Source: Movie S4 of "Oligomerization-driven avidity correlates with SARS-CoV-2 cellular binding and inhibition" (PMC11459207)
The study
The authors use mass photometry, a label-free optical method that detects single proteins by the light they scatter, to measure how spike trimers interact with ACE2 and patient-derived antibodies, in solution and on supported lipid bilayers. There are no cells or fluorescent markers; the contrast of a spot reports the mass of the particle.

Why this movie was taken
It shows purified wild-type (Wuhan-Hu-1) spike stabilised by six proline substitutions (HexaPro), tethered by its 6xHis-tag to a bilayer containing 1% NTA(Ni) lipid. The caption lists no added ligand; a companion movie shows the same kind of sample with an antibody added. Single panel, median-subtracted (600-frame window), contrast scale -0.03 to +0.03. Field of view 6.3 x 9.9 µm, scale bar 1 µm. Effective frame rate 270 Hz; 2700 frames cover 10 s of real time, played back at 30 Hz, so slowed about ninefold. No clock is printed.

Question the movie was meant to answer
How do the tethered spike particles look on the bilayer without antibody, in contrast, number and movement?

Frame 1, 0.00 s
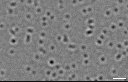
Each spot is probably a single spike trimer, the protein SARS-CoV-2 uses to grip ACE2, held on a fluid lipid bilayer that stands in for a membrane. From other work, the spike ectodomain is three heavily glycosylated chains, roughly half a megadalton in all, whose receptor-binding domains flip up to engage ACE2 or many neutralising antibodies. The six prolines hold it in the prefusion shape. Its His-tag, normally placed at the C-terminus where the transmembrane anchor would be, grips Ni-lipids, so the binding domains should face solution and the trimer should drift with its lipids.

No ligand is listed, so this is the baseline: do spikes stay separate and mobile without a bivalent antibody to bridge them?

At this moment roughly 70 to 80 particles occupy about 62 µm², a little over one per µm², scattered without large clusters. Most have similar moderate contrast, as expected for one dominant mass. A few are clearly darker, perhaps spike dimers, small aggregates or unresolved neighbours; elongated spots are most simply two trimers closer than the optical limit. One frame cannot show motion, but median subtraction erases anything stationary for most of the window, so these particles are probably mobile, and immobile spikes would go uncounted.

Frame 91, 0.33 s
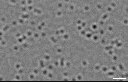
The tethered spikes are moving fast, which confirms the earlier inference: within about 0.06 s nearly every trimer's neighbours have changed, and by 0.33 s the whole arrangement is new. Diffusion of about 1 µm²/s, typical of His-tagged proteins on fluid bilayers, would carry a trimer roughly half a micrometre in 0.06 s, comparable to the spacing here, so individual trimers cannot be followed reliably across these gaps. Drag on the gripped lipids probably sets the pace, and a trimer holding several through its three His-tags would move more slowly.

The event closest to a lasting contact is a knot of about ten trimers right of and above the centre, which holds a very dark spot in most frames from 0.07 to 0.24 s. The dark spot changes from round to elongated to paired, and its contrast jumps between about 1.7 and 2.7 times that of an ordinary trimer. A stable dimer would keep its mass, so different trimers overlapping in turn within a chance crowd fits better; brief contacts cannot be excluded. By 0.28 s the knot has loosened into mostly ordinary particles.

Numbers stay at about 75 to 88 particles, most with the same moderate contrast, so the spikes show no sign of accumulating into oligomers.

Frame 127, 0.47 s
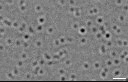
The spikes keep wandering independently, and at these shorter intervals one isolated trimer in the lower middle can be followed. It takes steps of roughly 0.1 to 0.35 µm every 0.02 s, in changing directions, and ends only about 0.25 µm from its start. That one random walk suggests perhaps 0.4 µm²/s, but seven steps cannot represent the population. Displacements pooled over all the trimers fit 1 µm²/s or slightly more, a typical step of about 0.27 µm per 0.02 s, so this trimer is on the slow side, by chance or because it grips more lipids.

A very dark spot in the lower middle at 0.38 s is replaced 0.02 s later by an elongated pair at nearly the same place, most simply two trimers separating after an unresolved overlap. Rows of trimers on the right also bend and loosen. Several dark spots are present at 0.47 s, so a minority of real dimers remains possible, but most of the roughly 80 particles keep the same moderate contrast.

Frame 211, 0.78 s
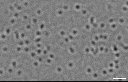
The spike trimers keep meeting and parting without building up stable assemblies. The strongest evidence is the loss of heavy signal. Of the very dark compact particles at 0.47 s, the one mid-field has no dark match nearby 0.02 s later. One on the right lasts longer: it keeps about twice the ordinary contrast through 0.50 s while moving only about 0.1 to 0.2 µm, as a dimer or a close pair would, but only ordinary trimers lie around it at 0.52 s. A stable dimer should not lose its mass in one step, so these were probably unresolved overlaps or, for the longer one, perhaps a brief contact.

At the bottom right a dark particle recurs from 0.52 to 0.65 s within about 0.5 µm. It fades at 0.56 and 0.63 s and turns elongated at 0.61 s, among several neighbours, so repeated overlap is likelier than one heavier particle.

About 80 trimers remain in view, so density is steady. Looser crowds on the left and right reshuffle around a sparser centre, probably as random density fluctuations.

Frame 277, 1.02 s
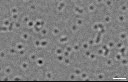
The baseline spikes still behave as separate, laterally mobile trimers, but one spot keeps open the possibility of brief trimer contacts. In the lower left-centre, a compact, very dark particle appears at 0.86 and 0.90 s, about 0.3 µm apart. At 0.94 s only ordinary particles lie around that place, and a dark one is back nearby at 0.98 and 1.02 s, shifted about 0.2 µm. Such steps would suit a diffusing heavy particle, but a stable dimer should not lose its extra contrast between. Two trimers parting and re-meeting, or different pairs overlapping by chance in a crowded patch, fits better; weak, short-lived binding cannot be excluded at this sampling.

Other dark spots resolve sooner: one on the right at 0.82 s has only ordinary trimers near it 0.04 s later. The arc and rod on the right at 1.02 s are probably chance line-ups too, since the rows at 0.78 s had broken up by 0.82 s. Density holds at roughly 70 to 80 particles, so there is no net clustering or obvious loss.

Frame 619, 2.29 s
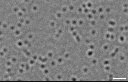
The spikes remain a freely mixing population of mostly single trimers, and the bilayer shows no sign of trapping them. The arc and rod on the right at 1.02 s are gone by 1.23 s, while the upper centre-right, nearly empty at 1.02 s, holds a loose crowd at 2.29 s. Crowds and gaps that keep relocating fit random diffusion better than fixed membrane domains or growing clusters. At about 1 µm²/s, a trimer moves roughly 0.9 µm in 0.2 s, so individual identities are lost between widely spaced views.

Roughly one to four very dark particles appear at most moments, without building up. Chance can account for about that many: 80 randomly placed trimers in 62 µm² should give one or two pairs within 0.1 µm, and still more that are too close to resolve fully. The longest-lived, near the right edge, stays dark from 1.30 to 1.37 s, then gives way to ordinary and elongated particles at 1.39 s; two trimers that linger close together, or touch briefly, would do this. A few pre-existing dimers remain possible, but total numbers stay near 80, giving no evidence of progressive assembly.

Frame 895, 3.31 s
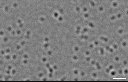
The spikes remain a dispersed, mobile population, and the heavy-looking particles of this interval do not survive close inspection. Near the right edge, a compact, very dark particle appears at 2.46, 2.63 and again at 2.80 s, which at wide spacing could pass for one diffusing dimer. Yet each appearance lasts only about 0.02 s: at 2.48 and 2.65 s only ordinary or elongated particles lie around the spot, and the 2.80 s particle has likewise lost its contrast one step later. A dimer should hold its mass, so these are best read as three separate overlaps, each probably of a different pair. Round shape is no proof of a dimer either, because two trimers that coincide closely also look round.

Very dark particles do not build up. Few are present at 3.14 s, and only about two at 3.31 s among some 80 particles of mostly ordinary contrast. The crowd at upper centre-right disperses as the centre empties, again without lasting clusters.

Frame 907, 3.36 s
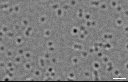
The spike trimers keep converging and separating, and this interval catches both phases at 0.02 s spacing. Right of centre, two ordinary particles about 0.45 µm apart at 3.31 s give way to one very dark spot between them, then to two ordinary particles nearby. Mid-field, just left of the crowd, an elongated pair becomes a compact dark particle and then a round, very dark one, drifting only about 0.2 µm. Two trimers sliding into optical overlap would explain this, though a brief contact, or a real dimer if it persists, cannot yet be excluded.

The dark particle at upper left-centre at 3.31 s has only ordinary trimers around it 0.02 s later, so that one was probably an overlap. The bottom-right one may persist for one step before a bent pair lies there. This weakens, without removing, the case for stable heavy particles. Numbers remain near 75, with no accumulation.

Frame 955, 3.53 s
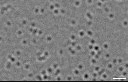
The spike trimers answer the question left open at 3.36 s: the round, very dark particle mid-field does not persist. By 0.03 s later only an ordinary-contrast trimer lies close by, so two trimers overlapping, or touching very briefly, explains it better than a stable dimer. Right of centre, two very dark particles at 3.41 s give way by 3.44 s to a crowd of ordinary and elongated ones, probably overlapped trimers separating. The lower-right dark particle lasts one more step, then only ordinary trimers lie around it.

One near the bottom right holds its place and contrast from 3.48 to 3.50 s. The dark one at 3.53 s is about 1.2 µm away, too far for a typical 0.03 s step of about 0.35 µm, so it is probably a different particle.

The crowd right of centre lasts about 0.1 s while its members rearrange. Since a micrometre-wide crowd needs roughly a quarter of a second to disperse at 1 µm²/s, no attraction is needed. Numbers stay near 80.

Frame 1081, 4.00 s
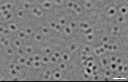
The spikes still show no lasting assembly, because heavy signal flares and vanishes from one moment to the next. Very dark particles number about two at 3.61 s and almost vanish by 3.77 s. At 3.93 s four appear together in and beside the lower right-centre crowd, each about twice the contrast of a single trimer, yet 0.02 s later that patch holds only ordinary and elongated particles and no comparably dark spot is left in the field. Four dimers could not all lose their mass in one step, so these were probably trimers overlapping in a crowd, or touching only fleetingly.

A second flare, of about five, comes at 4.00 s. The two dark particles in the lower right-centre crowd are therefore unlikely to be those of 3.93 s. The two at upper right are in sparser surroundings, but they too arise within 0.02 s among ordinary trimers, which suits pairs coming together better than a heavier particle arriving from outside. The five exceed the average of two to three, but such excursions are expected by chance. Numbers stay near 80.

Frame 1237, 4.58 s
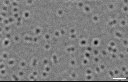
The spike trimers keep flickering between overlap and separation, and the 4.00 s flare is over almost at once. By 4.02 s the two dark particles at upper right have only ordinary trimers around them, which argues against newly arrived dimers there, and the lower right-centre crowd then loosens into mostly ordinary ones. No very dark spot is left at 4.19 s, but three return 0.02 s later elsewhere, so this is random coming and going and not a slow relaxation.

Right of centre, a compact dark particle is seen at 4.39, 4.48 and 4.57 s with spacings of about 0.4 µm, within the roughly 0.6 µm expected per 0.1 s at 1 µm²/s. One dimer could look like this at wide spacing, but at 4.43-4.46, 4.50 and 4.54-4.56 s only ordinary trimers lie along its path. Successive overlaps in a crowded area therefore fit better. Similarly, the darkest particle, at lower right at 4.39 s, has lost its extra contrast 0.02 s later. Numbers are near 85, still without accumulation.

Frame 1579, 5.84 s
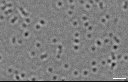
The spikes give no evidence for a lasting heavy species here. Right of centre, the dark particle of 4.58 s remains for only about 0.04 s before ordinary and elongated trimers replace it at 4.63 s. Other dark spots appear in that crowded neighbourhood at 4.76, 4.80 and 5.00 s, but ordinary trimers lie there in between. A dimer cannot shed and regain its mass like this, so different trimers overlapping in succession is the simplest account.

Heavy signal again rises and falls: about three very dark particles at 5.00 s, almost none at 5.63 s, and a few moderately dark ones at 5.84 s. The crowd right of centre tightens by 5.63 s and opens into a gap by 5.84 s, while the diagonal row at 5.00 s is gone 0.2 s later, so neither shows durable attraction.

The field does become a little emptier, from about 82 trimers near 4.7 s to about 74 from 5.0 s onward, while the contrast of a typical spike is unchanged. More trimers wandering out across the field edges than in would explain a change of this size; detachment from the bilayer is possible but would look the same.

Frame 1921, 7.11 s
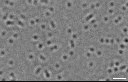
The spikes stay a mixing population of mostly single trimers, and no heavy particle can be traced across the interval. A dark spot appears on the left at 5.84, 6.06 and 6.27 s, with successive positions about 1.5 µm or more apart, a long way for the 0.9 µm expected per 0.2 s. More decisively, each has lost its extra contrast by the next moment, about 0.02 s later, so these are separate overlaps.

The round, very dark particle at upper left at 6.90 s is just as brief: neither 0.02 s before nor after is there a dark particle at that place. Two trimers coinciding for a moment explain it better than a dimer, and the elongated dark pair about 0.7 µm away at 7.11 s need not be related.

The loose rows at upper right at 6.48 s have lost their arrangement 0.2 s later, so the even row on the right at 7.11 s is probably another chance line-up. Trimer number is at its lowest here, roughly 65 to 80 with an average near 73, and turns upward again after about 6.8 s. Such a dip without a change in contrast fits random exchange across the field edges.

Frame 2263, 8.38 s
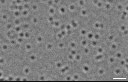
The spike trimers keep mixing as mostly single particles, and heavy signal again flares without carrying over. Three compact, very dark particles arise together at 7.96 s, the clearest such group in this interval, whereas 7.53 s has almost none and only ordinary or elongated trimers lie at those places 0.02 s before. Two hold their place and contrast for one more step and are gone by 8.00 s; the third weakens, returns as an elongated dark spot at 8.00 s, and has parted by 8.04 s. A dimer should hold its mass and, gripping more lipids, probably diffuse more slowly than one trimer (for another membrane-bound protein, dynamin, diffusion falls in proportion to subunit number [PMC8490153]), so brief overlaps are the simplest explanation. Contacts lasting a few hundredths of a second remain possible.

The darker particles at 8.38 s, including those at upper centre and lower right-centre, have only moderately raised contrast. The even row at 7.11 s is gone by 7.32 s, confirming a chance line-up, and a loose crowd now fills the upper left. Trimers are back to roughly 80, so the earlier dip was refilled and shows no lasting detachment.

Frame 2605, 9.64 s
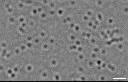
The spikes still mix mainly as single trimers, and one patch at lower right-centre tests whether anything heavier or slower is present. A very dark particle appears there at 8.80, 9.02 and 9.41-9.43 s within about 0.2 µm, which at wide spacing could pass for one heavy, slow spike, since about 1.6 µm is expected over 0.63 s at 1 µm²/s. But the contrast comes and goes: only ordinary or elongated trimers lie there at 8.83, 9.04 and 9.44 s, and dark spots also flicker nearby at 8.85, 9.46 and 9.50 s, the last two with an ordinary-looking gap between. A fixed mass should not fade and return, so repeated overlaps among passing trimers explain this better than a dimer or a trap in the bilayer.

Trimers are slightly more numerous on the right from 9.01 s while rearranging, by no more than a random density fluctuation allows. The wavy chain there at 9.64 s was absent 0.2 s earlier and keeps mostly ordinary contrast, suggesting a chance line-up. With roughly 80 trimers still present, the no-ligand baseline shows steady tethering without progressive oligomerisation.

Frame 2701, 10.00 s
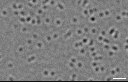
The spikes end the baseline as they began, a mobile population of mostly single trimers. Closer sampling removes the 9.64 s heavy-particle candidate: it has merged into an elongated group by 9.69 s, a very dark particle about 0.6 µm away at 9.70 s is within reach but lasts a single step, and by 9.76 s only ordinary and elongated particles occupy that patch. On the right, dark particles at 9.83, 9.87 and 9.89 s lie a micrometre or more apart and each lasts about one step. Each looks most like a pair overlapping, or touching briefly, then parting.

At upper left, three dark particles gather by 9.94 s. One lies close to a dark particle seen at 9.89 s, but at 9.93 s no very dark spot is there, so it is probably a fresh overlap; a single, less dark particle remains nearby at 10.00 s.

The wavy chain was gone by 9.70 s, confirming a chance line-up. The right stays slightly denser than the lower left, within the range of a random fluctuation. With about 80 to 90 trimers in view, as many as at the start, this system shows neither progressive clustering nor net loss over 10 s; rare or very brief contacts remain unresolved.

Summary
Purified prefusion spike trimers are tethered by His-tags to Ni-lipids, so each probably drifts with the lipids it grips, in an orientation that should leave its receptor-binding domains free. From 0.00 to 10.00 s, roughly 65 to 95 particles stay in view, on average 80, a little over one per µm², and most share a similar moderate contrast. One dominant mass is expected, since HexaPro spike is about 90% trimer of 550 kDa in solution [PMC9680610]. Neighbours change within about 0.06 s, and pooled displacements fit lateral diffusion of about 1 µm²/s; one trimer followed up to 0.47 s was slower, perhaps 0.4 µm²/s.

Trimers repeatedly meet and part: at 3.31-3.36 s two ordinary particles gave way to one very dark spot, then two ordinary ones again, most simply an optical overlap. Very dark spots average two to three per moment, as many as randomly placed single trimers would give. They flare and vanish within a few hundredths of a second, as at 3.93 s, when four appeared and none remained 0.02 s later. Crowds and rows formed and dispersed, and spacing beyond the optical limit is random. Numbers dipped from about 82 to 72 between 5 and 7 s and recovered, as chance exchange across the field edges predicts; binding balanced by detachment would look the same.

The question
Without antibody, the tethered spikes look like a dispersed, mobile population of mostly single trimers: uniform moderate contrast, about 80 particles and diffusion of about 1 µm²/s. The movie answers this clearly for appearance, number and motion. Stable dimers are rare at most: none can be followed, and dark spots lose their contrast as fast as overlaps of freely diffusing trimers would, whereas 2% of stable dimers would persist visibly. Contacts lasting hundredths of a second cannot be told from overlaps. Median subtraction hides immobile spikes, so the mobile fraction is unknown. The companion movie with antibody looks quite different: most particles are far darker, often beyond the contrast scale, and they move more slowly, at roughly 0.4 µm²/s. That fits added mass and perhaps bridged spikes gripping more lipids, and this movie is the baseline for it.

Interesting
First, brief spike-spike contacts may exist. A knot of about ten trimers held a very dark spot in most frames from 0.07 to 0.24 s, and other dark spots lasted up to about 0.07 s (1.30-1.37 s). Confidence is low, because the contrast fluctuated and random diffusion gives nearly as long a series of overlaps. Tracking at the full 270 Hz, at lower spike density, would show whether double contrast persists.

Second, spikes may differ in how many lipids they grip. The one short track was slower than the population. Confidence is low, as seven steps can look slow by chance and no separate slow group appears in the pooled movement. Comparing diffusion across NTA(Ni) fractions, or trimers with one versus three tags, would test this.

Third, trimer number fell by about a tenth between 5 and 7 s and returned. Chance exchange with the surrounding bilayer is most likely, since this range is expected for freely moving trimers at this density; a larger field, or counts over minutes, would separate it from unbinding and rebinding.

